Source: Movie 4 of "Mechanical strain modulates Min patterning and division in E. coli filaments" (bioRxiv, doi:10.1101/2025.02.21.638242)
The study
The authors use aztreonam, an antibiotic that inhibits the division protein FtsI, to make Escherichia coli filamentous, and ask whether cell curvature and mechanical strain are related to the Min system, which helps position the division site.

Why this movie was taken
It belongs to the experiments in which curvature is imposed from outside by a patterned substrate. A DH5α cell carrying plasmid pYLS68 (YFP::MinD, MinE::CFP, induced with IPTG) lies on an agarose pad with 1 µg/ml aztreonam at 37°C. The pad is moulded with a spiral channel made of half-circular bends (design radii 0.8 to 10.4 µm, channel width 0.7 to 1.1 µm), seen as faint concentric rings. Single panel: phase contrast (grey) merged with YFP::MinD fluorescence in false colour; the colour scale is not given. MinE::CFP is not displayed. One frame per minute, with a printed clock from 0 to 151 min. Scale bar 5 µm.

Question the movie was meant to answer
What shape does the cell take in the spiral channel over time, and how is the MinD signal distributed along it?

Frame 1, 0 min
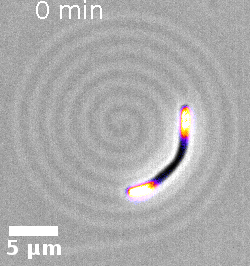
The system is a single E. coli rod whose wall keeps elongating while aztreonam blocks FtsI, the transpeptidase that builds septal wall, so it should grow without completing division. Known Min biology supplies the second part: MinD-ATP binds the membrane and recruits the FtsZ inhibitor MinC, while MinE stimulates ATP hydrolysis and releases MinD, which recharges and rebinds elsewhere. In normal-length cells this cycle drives pole-to-pole oscillation, leaving least inhibitor on average at midcell; in filaments, it often forms standing waves with several MinD zones. The moulded channel imposes curvature, so the experiment can ask how growth follows the bends and whether MinD distribution changes with shape.

The cell is already filamentous, about 12 µm along its axis, and occupies part of one turn, bent mostly through its middle with straighter ends. YFP::MinD is concentrated in both polar regions, each about 3 µm long, and depleted across the roughly 5 µm between them. This fits one phase of a standing wave in which the poles alternate with the middle, but could also be a stable bipolar pattern or a moment of transfer between poles. Min cycles commonly take about a minute or less, so one-minute sampling may not resolve them, and display saturation prevents comparing amounts at the two poles.

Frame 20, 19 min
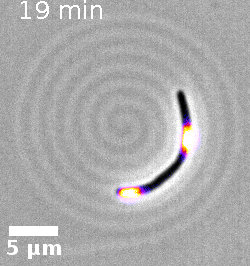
The filament keeps elongating without dividing while its Min pattern keeps switching. MinD leaves both poles, occupies the middle by 6 min, and is back near both ends by 10 min. That rules out the stable bipolar pattern I left open earlier and fits a standing wave in which poles and middle alternate.

By 16 min the arrangement looks asymmetric. MinD sits at the inner-leading pole and in a zone about a third of the way from the opposite pole. At 19 min the occupancy is reversed, with the outer pole and the complementary interior zone filled. With the cell now about 15 µm long, up from 12, the wave has probably gained an extra half-wavelength, as expected if its spacing is set by MinD–MinE kinetics and diffusion. Sparse sampling leaves transient asymmetry possible.

Both poles have advanced along the channel, and the inner-leading arm now follows the bend. No constriction is visible, consistent with FtsI inhibition. MinD visits both bent and straighter regions, so no curvature preference is evident.

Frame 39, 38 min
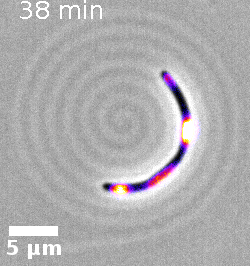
The filament keeps lengthening without visible constriction, from about 15 to 18 µm. Together with the previous interval, this corresponds to a doubling time of roughly an hour, so aztreonam is blocking division while sidewall growth continues, probably through MreB-directed insertion. As both poles advance, the formerly straighter inner-leading arm has bent along the channel, and the cell now arcs through nearly half a turn.

MinD still exchanges between complementary sites. The inner pole and opposite interior zone are filled at 22 min, and the outer pole and other interior zone by 28 min, supporting the extra half-wavelength proposed earlier. Intermediate states at 25 and 38 min, with weak and strong zones together, probably catch MinD leaving one set while rebinding at the other.

From 32 min, some end zones sit just inside a MinD-poor tip. Lengthening may be shifting the pattern, or these may be brief transfer states; one-minute sampling cannot separate them. MinD still visits both bends and straighter stretches, showing no clear curvature preference.

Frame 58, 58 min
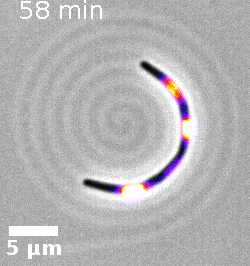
The filament is still elongating without visible constriction, from about 18 to 22 µm. Its doubling time remains roughly an hour, so FtsI inhibition is holding back division while sidewall synthesis keeps pace. Both poles keep advancing along the channel, bringing the cell just past half a turn, with its end segments still straighter than the middle.

MinD exchanges faster than the earlier slow switches suggested. The site short of the outer pole is full at 39 min, empty at 40 and full again by 42, so a cycle there takes no more than about three minutes. Another filament of this study, filmed every 10 s, cycles in about 80 s; sampled once a minute, such a cycle would look several minutes long.

The Min wave has probably added more zones. At 48 min MinD fills the inner pole, midcell and a site short of the outer pole, while at 55 min it fills the outer pole and two complementary interior sites. Repeats about 8 µm apart suggest that growth adds zones rather than stretching each one. At 56 min the inner pole fills while the outer pole is still occupied, and by 58 min the inner arm's zone is back, though weak, with both tips empty. As sampled, the inner arm has exchanged once more than the outer half, so the two ends are not tightly synchronised.

The tips still fill in other frames, so the MinD-poor tips noted earlier look like phases of the wave. Sites on bends and straighter stretches both alternate, giving no clear curvature preference.

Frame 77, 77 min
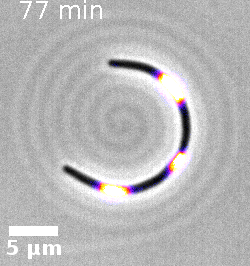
The filament keeps elongating without visible constriction, from about 22 to 28 µm, so the roughly one-hour doubling time persists under aztreonam. Its poles now enclose about two-thirds of a turn. The inner-leading end has curved along the channel, while the outer end is still straighter, probably because the free end bends only once growth pushes it against the channel wall.

The Min wave has probably gained another half-wavelength. At 55 min the poles were out of phase, and both are filled at 60-61 min only amid uneven interior zones. By 74 min MinD fills both poles and two interior sites, and at 77 min it fills three complementary interior sites, leaving both tips empty. Between these states, split or closely spaced zones appear mainly in the outer half, notably at 61, 67 and 71 min. Zones may be rearranging most there, but sampling a cycle of about a minute could also have caught ordinary transfers, so this does not locate where a new zone forms.

Spacing remains about 7–8 µm at 77 min. Neighbouring stretches of the same bend alternate, so curvature alone is not fixing MinD position.

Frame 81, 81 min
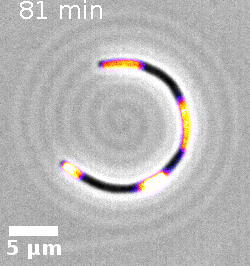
The standing wave appears to make one switch, with its parts changing in sequence. At 77 min MinD fills three interior sites and leaves both tips empty. By 78 min a small zone appears in the gap nearest the inner arm. At 79 min the inner-arm zone is gone, MinD has bound just short of the inner pole, and the outer zone only fades after that, so the outer pole fills last. By 81 min MinD occupies both poles and two interior sites, supporting the extra half-wavelength proposed earlier. MinE-triggered release and rebinding in adjacent gaps would explain this, with local coupling setting any lag.

The apparent half-cycle of 3–4 min is probably stroboscopic. Another filament of this study, filmed every 10 s, cycles in 70–90 s. A cycle of that length sampled once a minute would look 3–7 min long and run backwards, so the order in which the arms change cannot be trusted here.

The cell has gained about 1.5 µm, still without visible constriction. MinD continues to visit and leave both bent and straighter segments.

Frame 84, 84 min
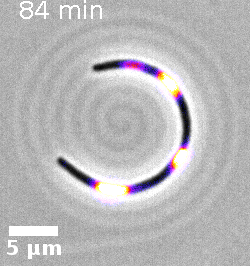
The Min wave returns to the pattern of 77 min. By 82 min MinD has filled the gap behind the inner pole while the outer half still holds its earlier zones. At 83 min the two outer gaps begin to fill beside a fading interior zone, and by 84 min MinD occupies three interior sites about 8 µm apart, leaving both tips empty. The return after seven minutes need not be a 7-min cycle: the swaps within a minute or two near 40 min make a cycle of about 60–90 s, sampled stroboscopically, more likely. The inner arm again seems to lead, but aliasing could create or reverse that order. What the frames do secure is the spatial pattern, two complementary sets of sites about 8 µm apart.

At 83 min the inner pole's remaining MinD is a small spot at the tip. In normal cells a MinE ring sweeps MinD poleward this way, so the same probably happens here, though MinE is not displayed. A weak zone between the inner pole and its neighbouring site at 84 min may be early rebinding.

The poles advance roughly 1 µm in total, without visible constriction. MinD leaves and refills parts of the same bend, so these switches do not reflect changes in curvature.

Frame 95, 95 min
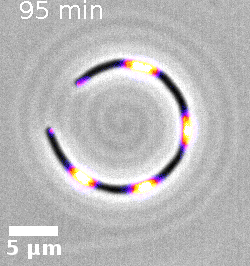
The filament has nearly closed a full turn. It grows from about 30 to 36 µm without visible constriction, so FtsI inhibition still blocks division. Elongation has quickened: this rise corresponds to a doubling time of about 45–50 min, against roughly an hour earlier, perhaps because the cell is still adjusting to the pad. The formerly straighter outer end now curves along the channel, supporting the idea that growth presses each end against the wall. The poles are offset radially, so further growth should carry the inner one inside the other.

The Min wave gains zones at both ends. From 86 to 89 min MinD appears in the same inner-half sites, while outer zones broaden, split and shift. At 90 min the inner end holds two zones, one at the pole and one about 5 µm behind it, where one long polar zone stood at 81 min. By 91 min, and again at 95 min, four interior zones stand about 6.5–8.5 µm apart, where three stood at 84 min. Lengthening of both arms probably opens room for another zone at this spacing, so insertion is not confined to the outer half.

Between 89 and 90 min the inner half swaps its interior sites within a single minute, after four frames that looked static. Static and fast stretches alternating like this fit a roughly one-minute cycle sampled once a minute. MinD still vacates and refills neighbouring parts of the same bend.

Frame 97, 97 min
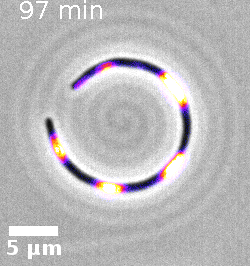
The Min wave switches nearly the whole filament to its complementary pattern within two minutes, starting near both ends. By 96 min MinD has bound just short of each pole and mostly left the inner arm's first zone, while the next zone along persists and only weak signal bridges the middle gap. By 97 min all four sites occupied at 95 min have emptied, and MinD fills the gaps between them plus a site near the outer pole. In the 77–81 min switch the outer pole seemed to fill last, so that lag is not fixed; local timing probably varies, or sampling distorts it.

The newly filled zone of the inner arm has already faded, leaving weak MinD reaching the tip, which fits a poleward MinE sweep.

Zones remain roughly 7–8 µm apart, so no half-wavelength is added. The poles advance about 1 µm together without visible constriction. Neighbouring parts of one bend exchange MinD, again arguing against fixed curvature preference.

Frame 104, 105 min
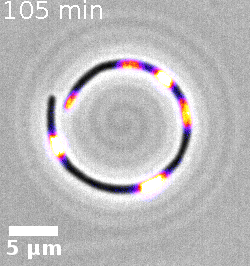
The filament has grown past a full turn, and its two poles now slide past each other in adjacent turns of the spiral. It lengthens from about 37 to 42 µm without visible constriction, so FtsI stays inhibited while the sidewall keeps growing. The inner pole overlaps the outer by roughly 1 µm, as predicted.

MinD switches fast enough to tighten the timing for one stretch. The upper inner-half zone filled at 97 min is empty at 98 min, while its neighbour toward midcell is full, and it has refilled by 99 min. A cycle there can take no more than about two minutes, in line with the 70–90 s measured in another filament of this study filmed every 10 s. The slower cycles seen between 77 and 84 min, and probably the leads and lags between arms, therefore came from aliasing.

From 103 min closely spaced zones appear, with three about 4 µm apart in the inner half at 105 min. These are probably gaps filling before their neighbours release MinD, or new zones forming. They lie within one similarly curved stretch, so curvature alone cannot place them.

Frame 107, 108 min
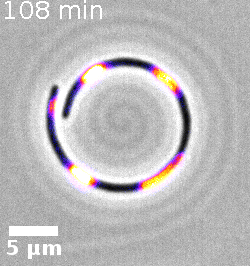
The Min wave rearranges into a more regular pattern, resolving the closely spaced zones seen at 105 min. Of those three inner-half zones, only the middle one is still in place at 108 min. The zone nearer the inner pole fades over 106-107 min, while MinD fills the gap between it and that pole. This favours transient overlap over the lasting addition of closely spaced zones.

Toward midcell and the outer half, occupied sites step toward the outer pole in successive frames. They could be a travelling wave, as MinE releases MinD at one edge and MinD rebinds at the other, or fast local exchange sampled once a minute. By 108 min MinD holds four strong sites and a weak one short of the outer pole, roughly 8-10 µm apart, with both tips empty. The longest, about 5 µm, could be reorganising.

The cell gains nearly 2 µm without visible constriction, and its poles overlap by about 2.5 µm. MinD again redistributes along similarly curved wall, so curvature alone does not place it.

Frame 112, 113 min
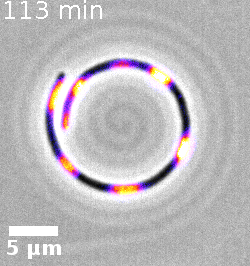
The filament's Min pattern reorganises into more zones. At 108 min MinD held four strong sites and one weak one. By 113 min it holds six, about 6.5-9.5 µm apart, plus signal at the inner pole and a weak zone between the first two sites. In the upper inner half, one zone broadens, resolves into two by 111 min, then loses the one nearer midcell, so some splitting is transient. Two bottom zones draw together at 112 min, then sit farther apart. Growth is probably making room for another half-wavelength, though transfers may inflate the count.

The site nearest the inner pole stays filled in every frame. With a roughly one-minute cycle, sampling could make it look stationary; MinD may instead dwell there. The lower-right zone shifts toward the inner pole, weakening my suggestion of a wave travelling outward.

The cell gains about 2.5-3 µm without visible constriction, and its poles overlap by about 5 µm. Zones still rearrange along similarly curved wall.

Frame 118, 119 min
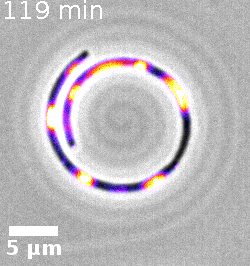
The inner arm's apparently persistent MinD site exchanges after all. That site, near the inner pole, stays filled through 115 min, fades at 116, and is empty at 117 while MinD fills the pole and the top of the inner half. At 118 min the site is full again and the top has emptied. This weakens my suggestion that MinD dwells there and favours stroboscopic sampling of a moving pattern.

Elsewhere, zones again step toward the outer pole: the one in the upper right seems to move about 14 µm along the cell between 114 and 119 min, far more than growth could carry it. This revives a travelling wave, although fast exchange sampled once a minute could mimic it. Strong zones at 119 min lie about 5-11 µm apart, and the long top zone is probably mid-transfer.

The cell gains about 5 µm without visible constriction, doubling its pole overlap to roughly 10 µm. MinD positions change far more than curvature does.

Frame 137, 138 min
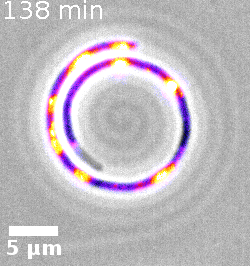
The filament passes from growth into envelope or energy failure, and the Min oscillation stops first in the half next to the failing pole. Up to 132 min it lengthens by about 8 µm with no visible constriction, but already more slowly after about 128 min. Then both poles nearly stop, gaining only about 1 µm by 138 min, so the earlier doubling no longer holds. The inner end turns pale in phase contrast: only the tip at 132 min, then about 3 µm by 138 min, also emptied of MinD. That end has probably lost dense cytoplasm, by local leakage or by cytoplasm retracting from the pole. Focus drift is less likely given the growth stall. No bulge appears of the kind that precedes lysis in cephalexin-treated filaments (PMC8372035), so this is not that form of beta-lactam lysis; light damage is another possible cause.

Until about 132 min the inner half changes nearly every minute. From 133–134 min two of its sites, at the top and upper right, stay bright in every frame, and by 137 min the inner half is nearly fixed while the outer half still rearranges each minute. Small MinD puncta appear from 133 min and are widespread at 135, and by 138 min weak signal fills most gaps. Loss of membrane potential or ATP could explain this: an ionophore stops MinD oscillation and leaves foci through the cell in other work (PMC3793866). The rest of the cell stays phase-dark, so complete lysis has not occurred.

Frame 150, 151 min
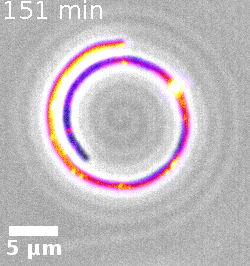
The filament stops growing and its Min oscillator fails along the whole cell, most likely because the cell has lost turgor and energy. Both poles draw back, mostly by 144 min, shortening the cell by nearly 3 µm (about 5%), as expected if a turgor-stretched wall relaxes elastically. The inner end stays pale through 150 min, with the edge of the phase-dark cytoplasm hardly moving while the tip recedes. Within the last minute the remaining pale stretch of about 2 µm turns dark to its tip. Cytoplasm that had retracted from the pole could suddenly have refilled it, which argues against a permanent leak, but a single frame cannot show how.

After a last rearrangement by 140 min, the outer half also stops exchanging, so MinD's main zones now stay put along the cell. Most hold through 147 min, then dissolve, and by 151 min signal is nearly continuous through the outer half. ATP depletion would leave MinD-ADP unable to bind membrane, though loss of membrane potential could contribute. The persistent upper-right focus is probably an aggregate; dimmer signal in much of the inner half suggests protein loss or poor mixing. The cell keeps its spiral shape as the MinD pattern collapses, without visible constriction.

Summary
Aztreonam blocks FtsI, so this *E. coli* cell elongates without visible constriction, from about 12 µm at 0 min to 59 µm near 132 min, doubling roughly hourly at first and in 45–50 min between about 77 and 119 min. Its advancing ends bend along the channel, almost close a full turn by 95 min, and slide past each other from 105 min. Known Min chemistry explains the MinD pattern: ATP-bound MinD binds membrane, and MinE releases it to rebind elsewhere. MinD starts at both poles, alternates with the middle by 6–10 min, then forms three zones at 77 min, four at 95 and six at 113. Average spacing stays near 8–9 µm while the cell grows about fourfold (19–130 min), so growth adds zones rather than stretching them. Single sites empty and refill within three minutes at 39–42 min and two at 97–99 min. Another filament of this study, filmed every 10 s, cycles in 70–90 s, so the slow cycles of 3–7 min here, and their order, are probably aliased. After 132 min growth nearly stops, the inner end turns pale and MinD stops exchanging, first in the inner half (by 137 min) and then in the outer (by about 140). The cell shortens about 5%, and by 151 min most zones have dissolved, probably through lost energy and turgor.

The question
The cell goes from a bent rod (0 min) to an arc (77 min), a nearly closed ring (95 min) and an overlapping spiral of about 1.1 turns at 113 min and 1.4 turns at 138 min. The movie answers the shape question clearly.

MinD occupies alternating, roughly regular zones whose number rises with length (0, 77, 95 and 113 min). It leaves and refills similarly curved wall (77–84 and 97–99 min), so curvature does not fix where it sits at any moment. Whether curvature changes how much MinD accumulates is not answered. The cell samples a narrow range of radii, roughly 5–8 µm, sampling is too slow, and display saturation hides amounts. There is no straight control. In another filament of this study, which buckles freely into a much tighter bend, the brightest MinD lies in the buckle, so an effect on amount at stronger curvature remains possible.

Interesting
1. The growth stall, pale inner end and arrest of MinD in the adjoining half come together (132–138 min), before the outer half stops. Local loss of energy or cytoplasm near that pole might spread along the cell. I am moderately sure of the sequence and less sure of the cause; the end darkens again only in the last minute, which suggests cytoplasm retracted and refilled. Membrane and periplasmic markers with a voltage or ATP reporter would show whether energy loss comes first; lower light doses would test phototoxicity.

2. Where new MinD zones form is open. Split zones appear mainly in the outer half (61–91 min), but the inner end also gains one, holding two zones at 90 min where one stood at 81. Zones might be inserted wherever a gap outgrows the natural spacing. I am unsure, because aliasing could create this. Imaging every 5 s with MinE displayed, plus pulse-labelling of new wall, would test it.

3. At 151 min MinD signal is nearly continuous through the outer half but dim in much of the inner half, with one bright upper-right focus that has been present since about 133 min. The focus is probably an aggregate; the asymmetry could reflect a cytoplasmic barrier or local protein loss. Confidence is low. Photobleaching across the boundary and at the focus, with a free fluorescent protein as control, would separate these.

